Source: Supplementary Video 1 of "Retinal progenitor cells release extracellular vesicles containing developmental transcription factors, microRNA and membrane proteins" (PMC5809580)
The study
The authors culture multipotent retinal progenitor cells from postnatal day 1 actin promoter-GFP mice and examine whether they release extracellular vesicles (EVs, membrane-enclosed particles about 30 nm to 1 µm across), at what size and rate, what the vesicles carry, and whether the contents pass to other cells.

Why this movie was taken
It is a sample recording from the NanoSight NS500 particle-tracking analysis. No cells are filmed. The sample is medium conditioned by the cells for 24 h (time point from the text, not printed on the frames), spun at 300 and 10,000 × g, passed through a 0.22 µm filter and, by the stated protocol, diluted 1:20 in PBS. A laser lights the liquid and particles are detected as points of scattered light. The image is greyscale, with one panel and no fluorescent marker; spot size is not a direct picture of particle size. Frame interval and scale are not stated; no clock or scale bar is visible.

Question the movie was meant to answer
Are there nanoscale particles in the conditioned medium, and if so, how do they look and move in solution?

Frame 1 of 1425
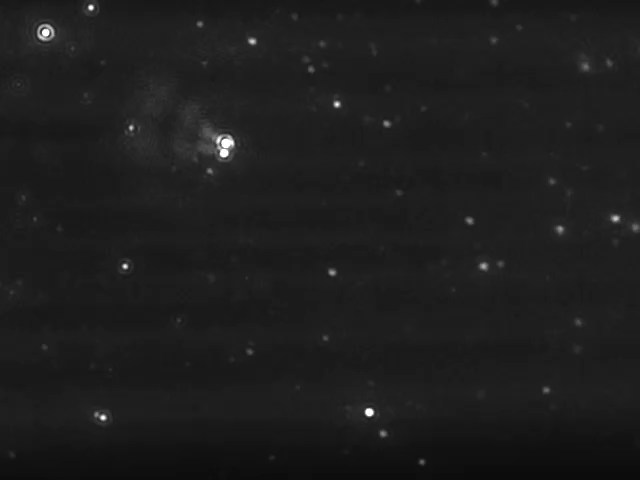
Retinal progenitor cells, like most cells, are thought to shed extracellular vesicles by two routes: multivesicular bodies fuse with the plasma membrane and release small internal vesicles (exosomes), and the plasma membrane itself buds off microvesicles. Either kind can enclose RNA and protein and deliver them to a neighbour, a possible signalling route in developing retina. Here the cells are gone; what remains is the fluid they conditioned for 24 h, cleared of cells and larger debris and filtered so that mostly particles below about 220 nm should remain. The recording will test whether such particles diffuse freely: water molecules buffet small ones further per unit time than large ones, so their tracks give hydrodynamic size.

At the start, the medium already holds many separate scatterers, dozens of points spread through otherwise dark liquid, as expected of a dilute suspension. Their brightness varies widely, probably reflecting mixed size and composition as well as depth in the beam; rings around some come from optics and focus, not membranes. The brightest, touching pair, with haze beside it, could be an aggregate, two overlapping particles or material stuck to the chamber. Scatter alone cannot separate vesicles from protein aggregates or lipoproteins, and one frame cannot show motion.

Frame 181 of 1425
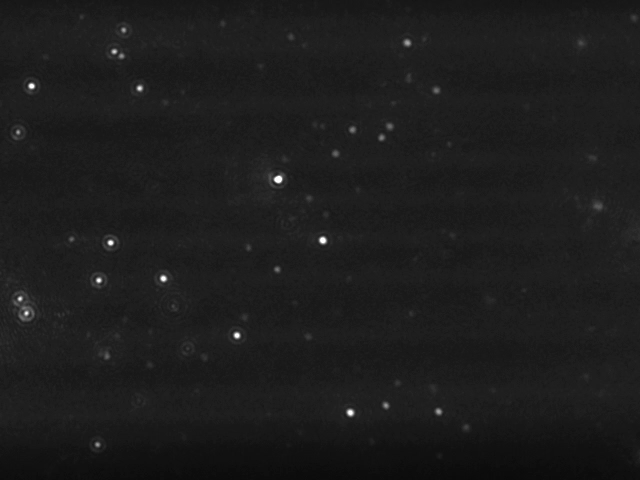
The particles are suspended in the liquid and moving: nearly every scatterer has changed place since the start, and neighbours rearrange rather than keeping a fixed pattern. That fits Brownian motion, in which each particle is pushed independently by water molecules. Beneath the jitter the whole population shares a slow drift in one direction, about 4% of the field width per 100 frames, probably liquid flow; tracking must subtract it before diffusion yields size. Some particles sharpen, while others fade into faint rings or vanish, probably as they move in depth; loss from view need not mean a vesicle has burst.

The brightest pair was two separate objects. One member separates almost at once and has wandered off by about frame 50, so that contact was a chance overlap. The other stays in view and travels with the drift, so it is not stuck to the chamber. It repeatedly turns two-lobed along different axes, dims to a point and flares again with haze. Small neighbours passing close explain some of those views, but a single elongated or irregular body being turned by water molecules fits best. Motion alone cannot show which particles are vesicles.

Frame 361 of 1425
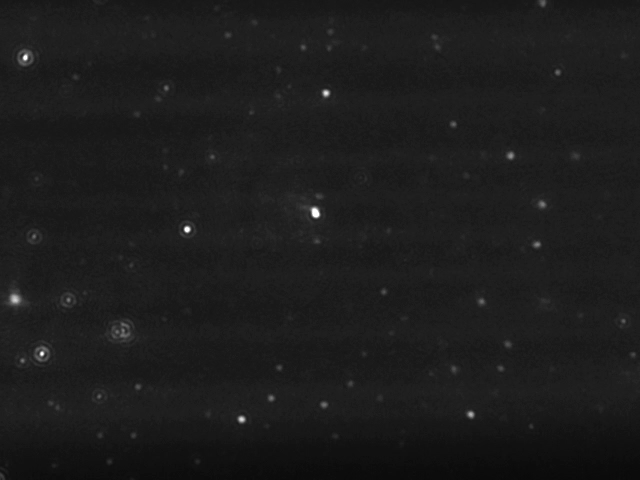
The particles keep diffusing and exchanging places on top of the shared drift, and a few strong scatterers stand out from the many faint ones. For particles much smaller than the wavelength, scatter rises roughly with the sixth power of diameter, so a rare large vesicle or a small cluster can outshine dozens of small vesicles; depth in the beam also matters.

The irregular body that outlasted the first bright pair almost disappears around frames 190 to 235, then brightens where it was expected, so it is very probably the same object. It flares with a wide halo, tightens into an elongated, sometimes two-lobed spot, and its long axis points in different directions from view to view, as expected of a tumbling pair or small aggregate. Smaller neighbours reshuffle around it while it makes modest progress along the drift, so it behaves as a larger, unattached body.

Near one edge, a ringed, irregular patch stays together as one unit from about frame 280, fading and sharpening into several ringed points. Separate vesicles would probably have spread by then, so an out-of-focus cluster or irregular body is more likely. Nothing shown identifies either as vesicular; vesicles and proteins can both aggregate after filtration.

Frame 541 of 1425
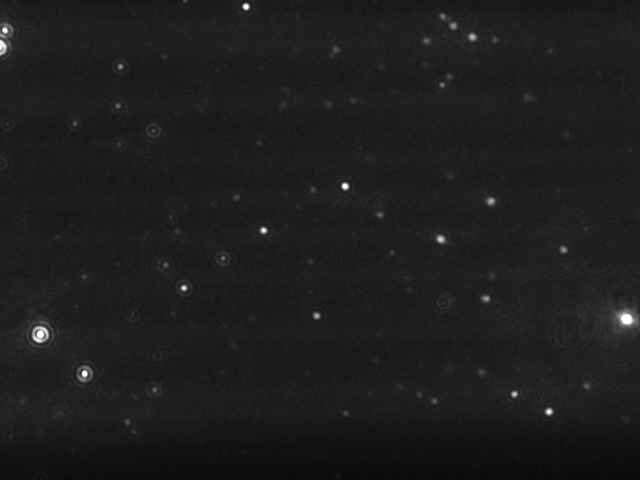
The suspension stays dispersed: particles keep wandering independently and turning over in depth, with a steady number in view and no build-up of clumps, so these frames give no sign that the sample is aggregating or clearing.

The ringed patch near the edge now looks more like one joined body. It keeps its company while drifting slowly inward, fades and returns several times, and briefly sharpens into a compact, ringed two-lobed spot whose lobes then lie at a new angle, while nearby particles come together and scatter. Two unbound vesicles would probably drift apart, whereas a doublet tumbles as one body. It is faint by the end of the interval. Tracking would size such a doublet as one larger particle.

The tumbling body near the centre also persists. It is again compact, hazy or elongated by turns, moves along with the drift, and has become faint without leaving, as an unevenly scattering body turning or moving in depth would. Its travel argues against lasting adhesion. A diffuse patch on the far side drifts toward the edge and becomes a strong scatterer there, probably as it comes into focus; glare does not reveal its size or whether it has a membrane.

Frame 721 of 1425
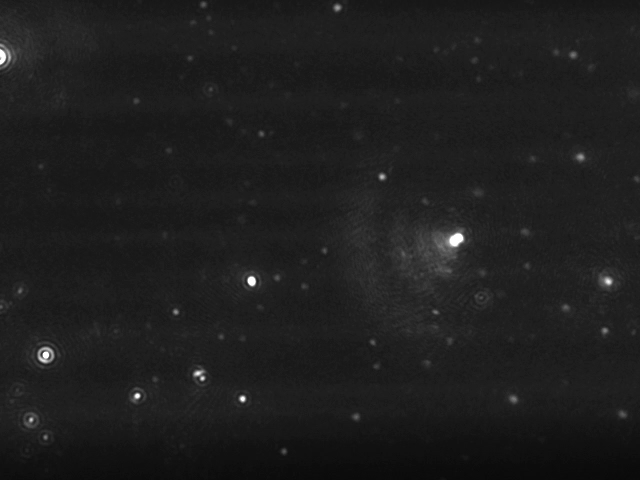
The suspended particles still diffuse independently, but two bodies keep their identity and tumble. The ringed body near the edge brightens into a clear two-lobed spot; its lobes stay together while the neighbours rearrange, their axis turns through many angles, and its brightness rises, falls almost to nothing and partly recovers. A chance pair would be expected to part over so many views, so a bound doublet or one irregular particle is now the better reading. It is carried slowly along with the rest of the suspension rather than held in place.

Near the centre, the other tumbling body brightens strongly, fades for roughly 40 frames from about frame 640, and then flares again a little farther along the drift, elongated and with a fan of haze on one side. Its dim spot remains traceable through most of the gap, so this is very probably one body that scatters unevenly as it turns, perhaps also moving in depth. The strong scatterer at the opposite edge drifts out of view rather than breaking up. Most particles remain single, with no general clumping.

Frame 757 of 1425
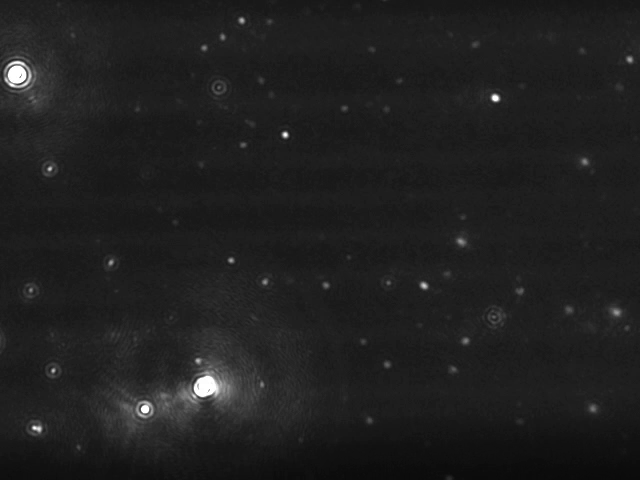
The suspected doublet keeps holding together, which strengthens the case that it is one body. While single particles around it trade places, it creeps along with the drift, dims almost out of view, reappears two-lobed at new angles, then flares until the lobes merge in glare. A tumbling, elongated body sends a varying share of its scatter to the camera, and depth in the beam probably adds to this, so the flare need not mean growth or fusion; a second large particle arriving from another depth is also possible. Whether its parts joined after filtration remains a guess, because interference can shape the lobes and their spacing is not a size.

The tumbling body near the centre does the reverse: its haze disappears, it shrinks to a compact point, almost vanishes and returns weakly, again without visible fragments. A strong, round scatterer that had been half out of view at the edge drifts further in. Most other particles still diffuse singly, though glare may hide faint ones near the doublet.

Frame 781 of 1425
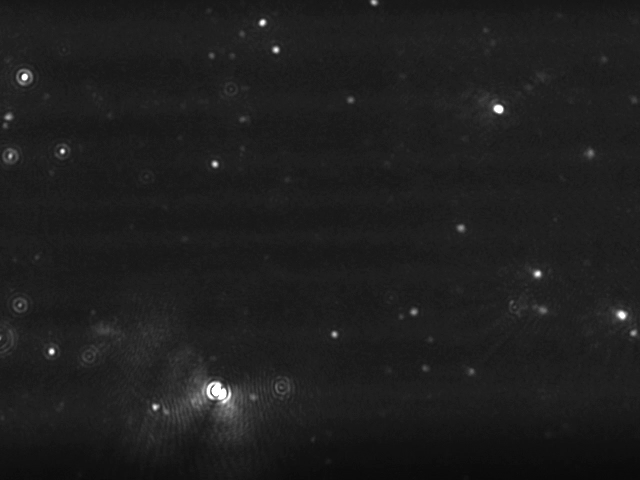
The suspected doublet comes out of its flare showing two lobes again, so the flare was not a lasting change in the body. As the glare subsides the lobe axis swings through roughly a quarter turn while the body moves only about one spot width, mostly with the drift. This supports an elongated or irregular body: water molecules turn it as well as push it, and rotation slows with roughly the cube of size, so tumbling slow enough to see suits a large particle or small aggregate. Interference and saturation distort the lobes, so neither their spacing nor their number can be read as the true shape. Reorientation can explain the flare without a second particle.

Near the top, a useful contrast appears: a few single particles drift close together, change their spacing and separate again, as expected of chance encounters without lasting adhesion. The round strong scatterer near the edge dims as it moves slowly inward, and the doublet's brightest neighbour also fades without joining it. Elsewhere particles keep diffusing singly, with no general clumping.

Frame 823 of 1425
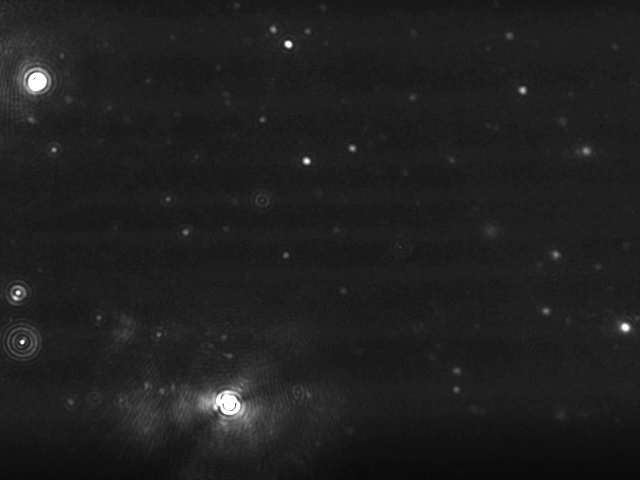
The suspected doublet keeps tumbling, and its scatter shows this better than its outline. The fan of haze around it swings from one side to another, dims, then returns on both sides, while the body itself moves only at about the pace of the drift. An elongated or irregular body scatters unevenly, so its beam pattern turns as water molecules rotate it. Its lobes meanwhile shift into a broken, rounded ring; saturation and interference can produce that, so one irregular particle remains as possible as two joined ones.

The round scatterer near the upper corner behaves differently. It flares once, drops back to a small ringed point, then brightens again unevenly into a glaring spot with concentric rings, also travelling no more than about the drift. It is mostly round, so a large, more compact particle moving in depth into stronger light is a reasonable guess; growth is less likely.

The loose group near the top keeps changing its spacing, so those particles are probably unbound. Most others still diffuse singly, without general clumping.

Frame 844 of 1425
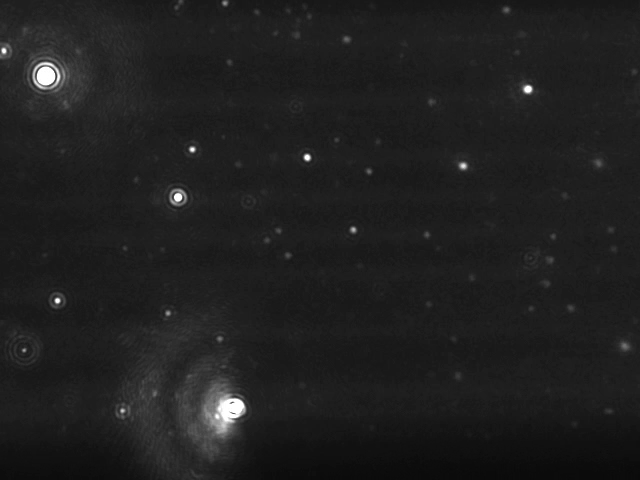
The suspected doublet keeps tumbling as it creeps along with the drift, and the large round particle near the upper corner serves as a partial comparison. The doublet's broken ring gives way to two lobes that turn to new angles, then its scatter weakens and finally flares as broad banded arcs on one side. The corner particle is just as glaring and wavers strongly in brightness, yet it stays nearly round apart from a brief elongation around frame 835. Saturation alone is therefore a poor explanation for the doublet's persistent lobes, and an elongated or two-part body is more likely, although one irregular particle still fits. The arcs are probably interference within its scatter, not material being released.

The corner particle no longer looks as though it is simply moving into stronger light, since it now fluctuates from view to view without a clear trend; turning or movement in depth could both do this.

Smaller particles turn over much faster. Several pass near the doublet without visibly joining it, and one near the centre is briefly bright and then apparently dims, probably by moving in depth. The suspension remains mostly dispersed; scatter still cannot show which particles are vesicles.

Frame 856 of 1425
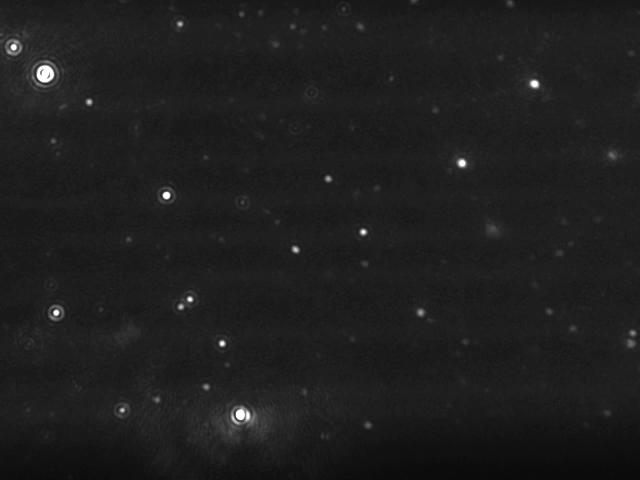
The suspected doublet rotates out of its strongest scattering orientation without shedding anything visible. Its banded arcs first broaden, then collapse within a few frames as the core becomes elongated, turns, and ends as a compact spot with a crescent at one side. The body itself has moved only slightly, so reorientation is still the simplest cause, perhaps with some movement in depth. Small particles now appear around it; fading glare probably unmasked some, so they should not be read as fragments.

The large particle near the upper corner also dims, and its round core now shows a broken, dark-marked centre. My use of it as a control was therefore too strong: saturation or interference may shape the doublet's lobes too, although its changing axis still favours an irregular body.

Between these two, a faint particle comes close to a brighter one, and they end side by side as distinct spots. This may be only a chance encounter. A diffuse patch nearby appears and fades, probably out-of-focus material or stray scatter. Most other particles remain dispersed.

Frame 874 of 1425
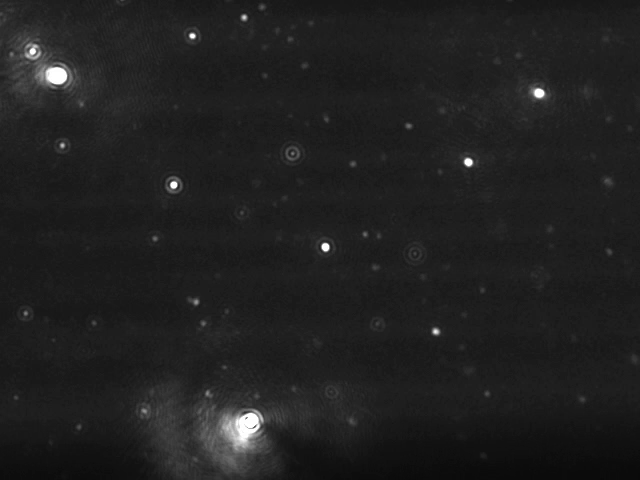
The suspected doublet keeps turning while it creeps along at about the pace of the drift, and its scatter changes much faster than its position. Its haze fans to one side, spreads, swings round and nearly disappears as two unequal lobes become clear. It then returns broadly on one side while the core rounds into a ringed spot, so neither form alone gives its true shape, and rotation of an irregular body remains the simplest explanation.

The large particle near the upper corner again becomes elongated and throws haze to one side. I called it compact too readily: it too may be irregular, although saturation or its ringed neighbour could contribute.

The two small particles that ended side by side soon dim and move apart, favouring a chance encounter over adhesion. Several strong scatterers show the suspension's steady drift beneath their individual jitter; it stands out in them because they wander less, and tracking must subtract it for every particle. Most other particles still diffuse singly.

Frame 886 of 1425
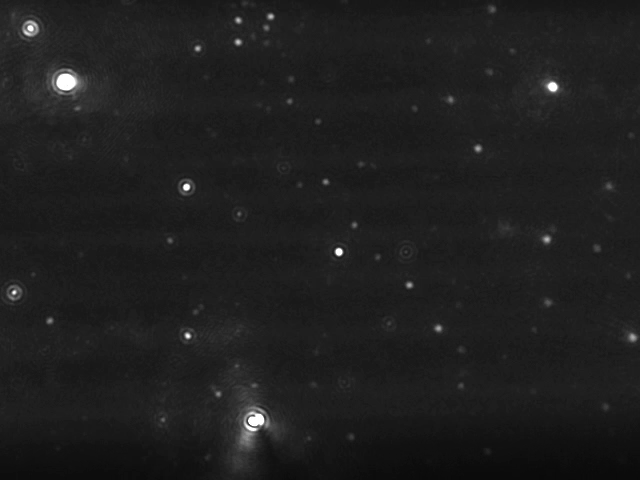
The suspected doublet keeps turning, and its scatter changes from one orientation to the next faster than the body travels. Its one-sided haze nearly vanishes as two touching lobes become clear, returns strongly a few frames later as they tilt, then narrows into beams above and below a ringed core. Such a reversible sequence suits rotation of an irregular body; release of contents would not be expected to reverse.

The large particle near the upper corner rounds up, then becomes slightly elongated again even as its ringed neighbour moves away. The neighbour is therefore probably unbound and is a less likely cause of the elongation than I allowed.

Some particles move against the general drift over this short span, which is expected: in a dozen frames drift carries a typical particle only about a quarter as far as diffusion does, so single steps point every way even in a uniform flow. A small particle brightens near the central scatterer and dims without joining it. The suspension remains dispersed.

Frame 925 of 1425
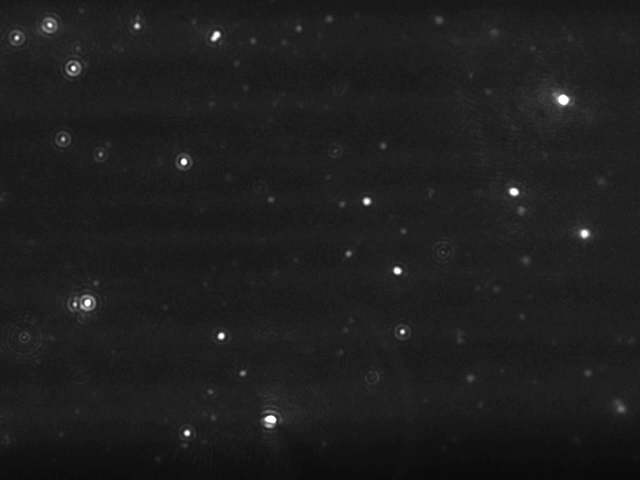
The large body near the upper corner proves to be an intermittent scatterer: it falls from glare to a ringed point, flares with a dark-cut centre, nearly vanishes, then reappears as a point. Over the interval it shifts by only about one spot width, roughly what the drift would give, so growth or loss of contents is unlikely; rotation of an irregular particle, with some movement in depth, fits better. Its glare was therefore poorer evidence of size than I implied.

The suspected doublet keeps tumbling, its haze swinging through several directions before almost disappearing around a banded core. It, the corner body and the strong scatterer opposite all shift the same way while differing in their other motion, as expected of shared drift with independent diffusion on top.

Near the top, two particles come almost into contact around frame 907, and their common axis then turns across several views: a possible new doublet, though a chance encounter remains plausible. Toward the side, a bright ringed particle also gains closer, fainter neighbours, but their spacing varies, so attachment is doubtful. Most others diffuse singly.

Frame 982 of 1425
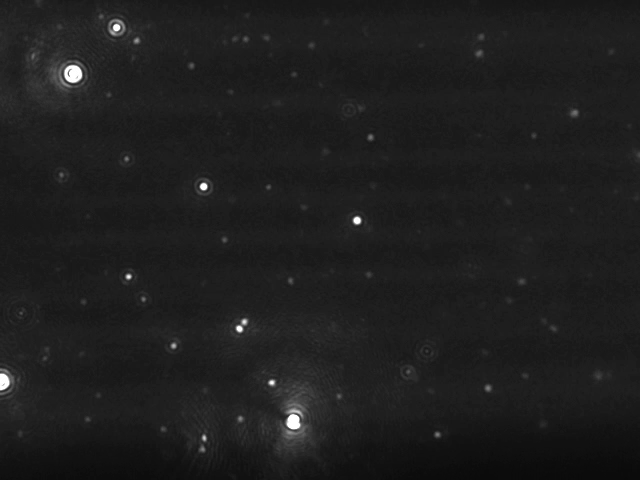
The suspected doublet still tumbles as one unit. It turns from a tilted two-lobed spot to an upright, waisted one and back to an elongated tilted core, while its haze spreads sideways and then above and below. Its travel is now easy to see because it has accumulated: it moves on at nearly the same pace as before, close to that of the whole suspension, so the liquid is carrying it and adhesion to the chamber is unlikely. The strong scatterer opposite shifts the same way. The corner body barely does over this interval, as its own diffusion can cancel a drift this slow.

The corner body flares and dims repeatedly, as a rotating irregular particle would. Another strong scatterer enters at the nearby edge.

The possible doublet near the top keeps company for some 50 frames in all, repeatedly touching and opening, then gives way to a loose, widening group. That favours a prolonged chance encounter or weak, reversible contact over a rigid bond; the ringed group toward the side also spreads. Two particles above the tumbling body have just come together, too recently to call them bound.

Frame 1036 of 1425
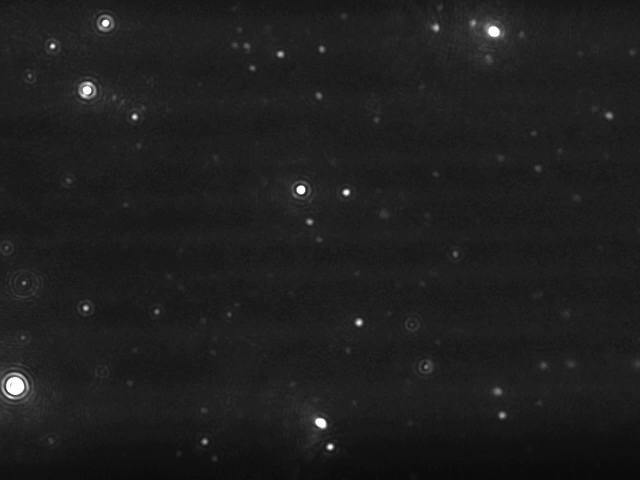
The same slow drift keeps carrying the strongest scatterers, with diffusion superimposed. The tumbling body moves on, the corner body joins the same net shift after its pause, and a hazy scatterer enters from the top edge on a similar course. The strong scatterer at the side edge nearly leaves, comes inward by about one spot width within some 15 frames and steps partly back; that exceeds what drift alone would give, so glare does not guarantee slow movement and brightness is a weak guide to size.

Two encounters have not become lasting attachments by now. The pair I called too recent to judge spreads, draws closer, touches and then disperses after about 30 frames, while a bright particle comes almost against the tumbling body and is clearly separate at the end. Both favour unbound particles meeting by chance.

The corner body dims, flares with one-sided haze and dims again, still consistent with irregular scatter. The suspension remains dispersed, but nothing here distinguishes vesicles from other particles.

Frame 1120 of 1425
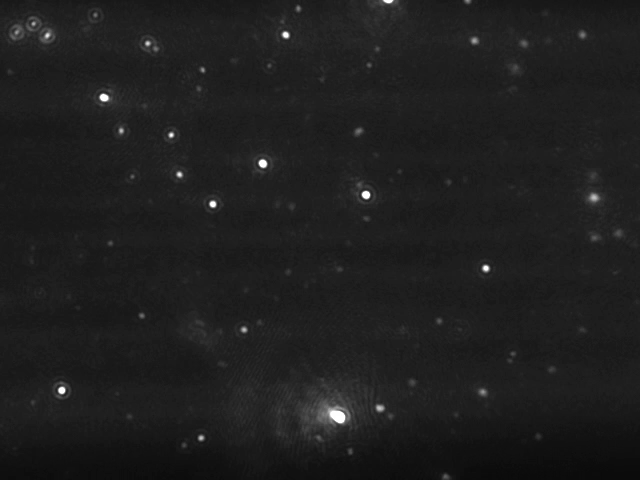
The particles' brightness keeps changing without a matching change in what they are. The scatterer at the side edge, earlier the brightest in view, slips half out of view, returns at full glare and then moves rapidly inward, roughly a tenth of the field width within about 35 frames and far ahead of the drift, while shrinking to an ordinary ringed point. No fragments appear, so movement in depth or rotation is more likely than loss of contents, and such travel suits a mobile particle rather than a very large one. The hazy scatterer near the top likewise fades to a faint patch.

The bright neighbour returns almost against the tumbling body and stays beside it for about 50 frames, their spacing and relative angle changing, then draws away and dims. Parting favours a prolonged chance meeting, perhaps helped by shared drift, though weak, reversible adhesion is possible. The tumbling body then flares with broad haze, again probably by turning.

The tumbling body and the corner body still follow the common drift, unevenly because each also diffuses. Three ringed particles now lie close together in the corner, too recently to call a cluster.

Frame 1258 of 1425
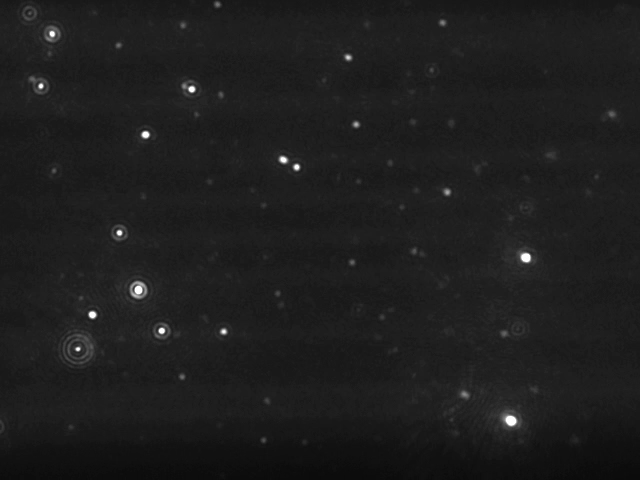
The tumbling body keeps turning but fades from strong scatter almost to nothing, so rotation and depth now probably act together while the drift carries it on. More than once its haze collapses into two side-by-side lobes, and each time it flares again as a single glaring spot; only from about frame 1210 does it weaken to a dim patch I can no longer follow with confidence. No spreading fragments appear, which favours a weakly scattering orientation or departure from the light over rupture. The glaring particle lower right came in from the bottom edge, against the slight downward part of the drift, and is a different one.

A central particle flares with haze for some 80 frames and is then lost, a reminder that glare is transient. The corner body also dims almost out of view before recovering.

The three ringed particles do not become a rigid cluster. Two keep overlapping and parting for about 80 frames, at times opening to two or three spot widths, which fits repeated chance overlap or weak, reversible contact. Shared drift still shows in the strongest scatterers. Two bright particles have just come close near the centre, too recently to call bound.

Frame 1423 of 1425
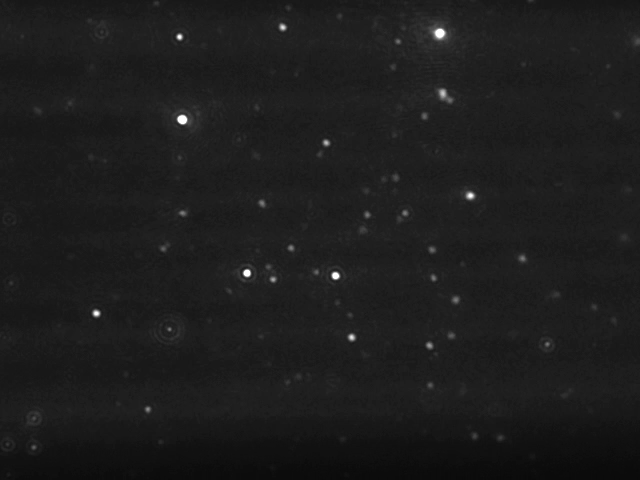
The conditioned medium ends the recording as it began, a dilute suspension of separate, diffusing particles, with no progressive clumping or clearing and about as many in view. The two particles that met near the centre overlap and touch, then part within about 20 frames, favouring another chance encounter. Two ringed particles at the right likewise overlap, then lie apart, though I cannot be certain they are the same two.

The drift is still running: the broadly ringed particle at the left creeps inward almost throughout, somewhat ahead of the average, its rings dimming and returning as it changes depth, while much smaller scatterers are reshuffled around it. A strong scatterer entering from the top flares with a fan of haze that collapses without visible fragments and brightens again, fitting rotation or movement in depth. The glaring particle at lower right fades out by about frame 1300; the glare higher up is a separate particle, since both were in view together. A dim, elongated spot briefly brightens about where the lost tumbling body should have drifted, possibly the same body.

The movie therefore shows suspended particles moving largely independently. It cannot show that progenitor cells released them: that needs an unconditioned-medium control, plus membrane and cargo markers.

